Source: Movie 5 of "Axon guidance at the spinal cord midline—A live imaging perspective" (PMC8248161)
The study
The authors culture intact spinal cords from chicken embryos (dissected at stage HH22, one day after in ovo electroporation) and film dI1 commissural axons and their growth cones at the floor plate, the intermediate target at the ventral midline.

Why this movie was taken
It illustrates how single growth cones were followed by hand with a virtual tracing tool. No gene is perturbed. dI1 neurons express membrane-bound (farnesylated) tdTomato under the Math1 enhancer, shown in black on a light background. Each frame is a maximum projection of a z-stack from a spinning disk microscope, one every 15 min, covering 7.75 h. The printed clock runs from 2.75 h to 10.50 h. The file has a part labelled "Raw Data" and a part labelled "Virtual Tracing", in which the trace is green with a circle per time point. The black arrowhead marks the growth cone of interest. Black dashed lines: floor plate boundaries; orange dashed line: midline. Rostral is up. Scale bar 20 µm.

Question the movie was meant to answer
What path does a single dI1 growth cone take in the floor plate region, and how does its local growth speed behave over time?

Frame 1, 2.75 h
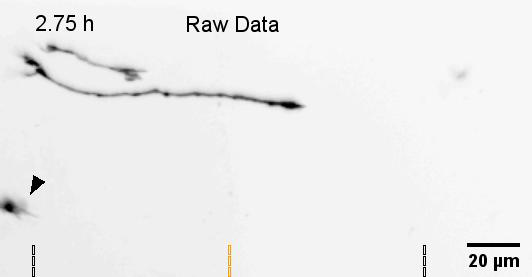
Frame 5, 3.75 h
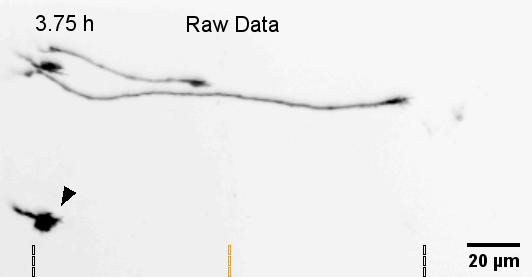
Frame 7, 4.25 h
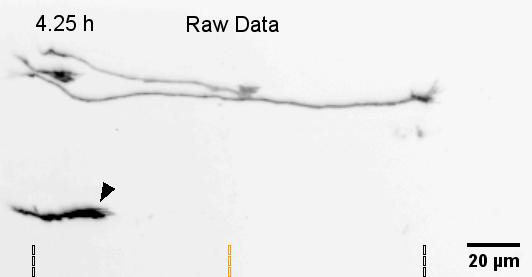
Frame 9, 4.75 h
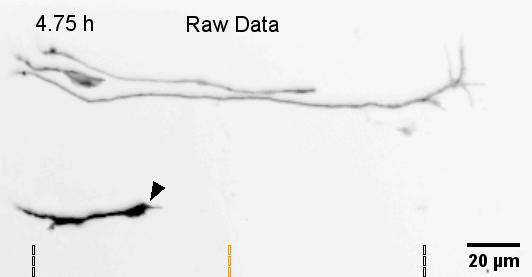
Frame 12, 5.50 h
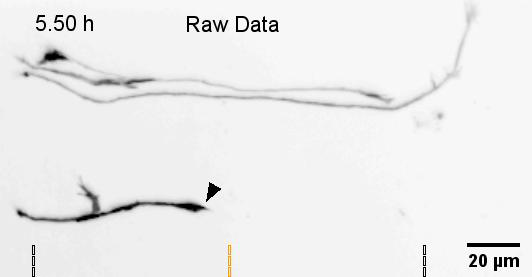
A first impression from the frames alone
A faint, shape-changing granular body wanders into the floor plate against the direction of axon growth. Seen: a pale patch attached to no axon recurs in nearly every frame. It starts roughly 13 µm outside the contralateral border, lies near that border at 4-6 h, and reaches about 30 µm past the midline by 8 h. From 9 h it jumps back and forth by tens of µm. Its outline changes between frames, and it often looks like a cluster of puncta. The notes never mention it, and axon growth does not explain it. Inference: persistence, shape change and net displacement fit a motile cell, perhaps an early macrophage or microglial precursor carrying engulfed tdTomato-labelled membrane, or another migrating cell. If so, the floor plate is patrolled while axons cross it. Drifting debris, or several unrelated fragments, remains possible.

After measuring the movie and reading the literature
A speckled roaming body near the crossing axons
In two of five chick spinal cord recordings examined, a small body attached to no axon wanders across the region where axons cross the midline and changes shape much as a crawling cell would, but nothing shows what it is or whether it lies inside the tissue or just beneath it.

Whether this is a macrophage, whether it lies inside the floor plate, and whether it has eaten axon membrane are all untested: the files hold no marker, nucleus or depth. The one test of directed entry that could be run came out negative.

What is seen is narrower but real. A core of a few micrometres with fainter granules around it, attached to no axon, can be followed in 29 of 29 frames from 2.75 to 9.75 h. It stands 36-65 grey levels above background, where an empty stretch gives under 5 in 20 of 24 frames and 9-15 in four. Positions were seeded by eye, and an unseeded detector missed the core in 8 frames. A static dot barely moves in frames 9-29. Shuffling frame order lengthens the typical step almost fourfold, so this is one coherent series, though eye seeding helps that result.

The body starts about 14 µm outside the contralateral border and is 33 µm past the midline at 8 h, as reported. It usually moves 7 µm per 15 min, which is growth-cone speed, with jumps of 13-27 µm throughout and not only after 9 h. Travelling 'against axon growth' is not distinguishable from an undirected walk (p = 0.33).

Enlarged, its granule strings lengthen, swing and withdraw, which passive debris in agarose-embedded tissue should not do. Movie 4 adds one clear case: a compact body with a thin tail that reverses repeatedly and covers up to 48 µm in 15 min, with its last three positions read by eye; a faint speckled series there is less certain. The two clear bodies look different and need not be one cell type. In all, 2 of 5 recordings show such a body; the others are crowded or were only sampled.

The best explanation is a crawling cell (about 75%), perhaps a macrophage or ameboid microglial precursor (about 50%). Granular label suggests swallowed material, because a cell making the farnesylated reporter should be outlined; that is inference, and caspase staining is very low in these cords. With meninges attached and only projections shown, the cell may be crawling beneath the floor plate. 'Patrolling' is not established.

The paper does not mention the body; Figure 7g shows it unlabelled. The nearest review, PMC10213237, already places such precursors in early chick CNS and ventral mouse cord. What remains new is only this live view during crossing. Depth, minute-scale imaging and a macrophage stain would decide.

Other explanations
1. A cell in the attached ventral meninges or at the agarose surface, not in floor plate tissue. For: meninges are kept and stain intact, the cord lies ventral side down, and the projection hides depth. Against: nothing measured. About 50% given that it is a cell.
2. Passive debris or drifting axon fragments. For: faint, granular, undirected walk, dissected tissue. Against: agarose embedding, static dot, granule strings that extend and withdraw, tail in Movie 4. About 15%.
3. Several unrelated fragments linked by eye. For: seeds by eye, 8 of 29 cores missed by the unseeded detector. Against: permutation test. About 7% for Movie 5; higher for the faint Movie 4 series.
4. Another labelled migrating cell (neural crest, endothelial, blood, ectopically electroporated). For: no marker; the compact Movie 4 body could be one. Against: Movie 5 label is granular, not membrane-wide. About 20%.
5. Autofluorescent granules in a phagocyte. Untested; leaves the cell reading intact but removes engulfment.
6. Stage drift or repeated frames: not supported.

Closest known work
Nearest: PMC10213237 (opened at passages), review of embryonic microglia. It cites macrophage progenitors in the chick fourth ventricle and later the spinal cord (Cuadros 1993), ameboid cells in early chick roof plate (Kawaguchi 1980), and microglia in mouse spinal cord from E11.5, entering the ventral marginal zone along radial glia at E13.5 (Rigato 2011). Same: cell class, early CNS, ventral cord in mouse, motility. Differs: the passages read do not film such cells at the chick floor plate during commissural crossing.
PMC10816009 (opened at passages), review: avian precursors invade through the pial basal lamina before vascularisation; amoeboid microglia cluster near dying dorsal root terminals in mouse. Differs: other sites, no crossing axons filmed.
PMC8248161 (opened): the source; does not mention the bodies.
Cuadros, Kawaguchi and Rigato primary papers were not opened. Nine searches returned no closer paper.
Left as new: only the live view of unattached motile bodies at the chick floor plate while dI1 axons cross, identity unknown.

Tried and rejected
Directed migration into the floor plate: came out negative, p = 0.33 and 0.14. Stage or tissue drift: rejected with a static dot for frames 9-29. Repeated raw frames: none. Unrelated fragments: permutation test, with the caveat of eye seeding; the unseeded detector missed the core in 8 of 29 frames. Red-green coincidence in Movie 1: the detector mostly caught growth cones and dense axons, uninformative. A green beaded strand with a pale disc in Movie 1 looks like an axon with a spread end and was not counted. Specks in Movie 2 frames 7-10 are too brief to follow. Movie 26 was viewed only at alternate frames of its first half and is crowded.

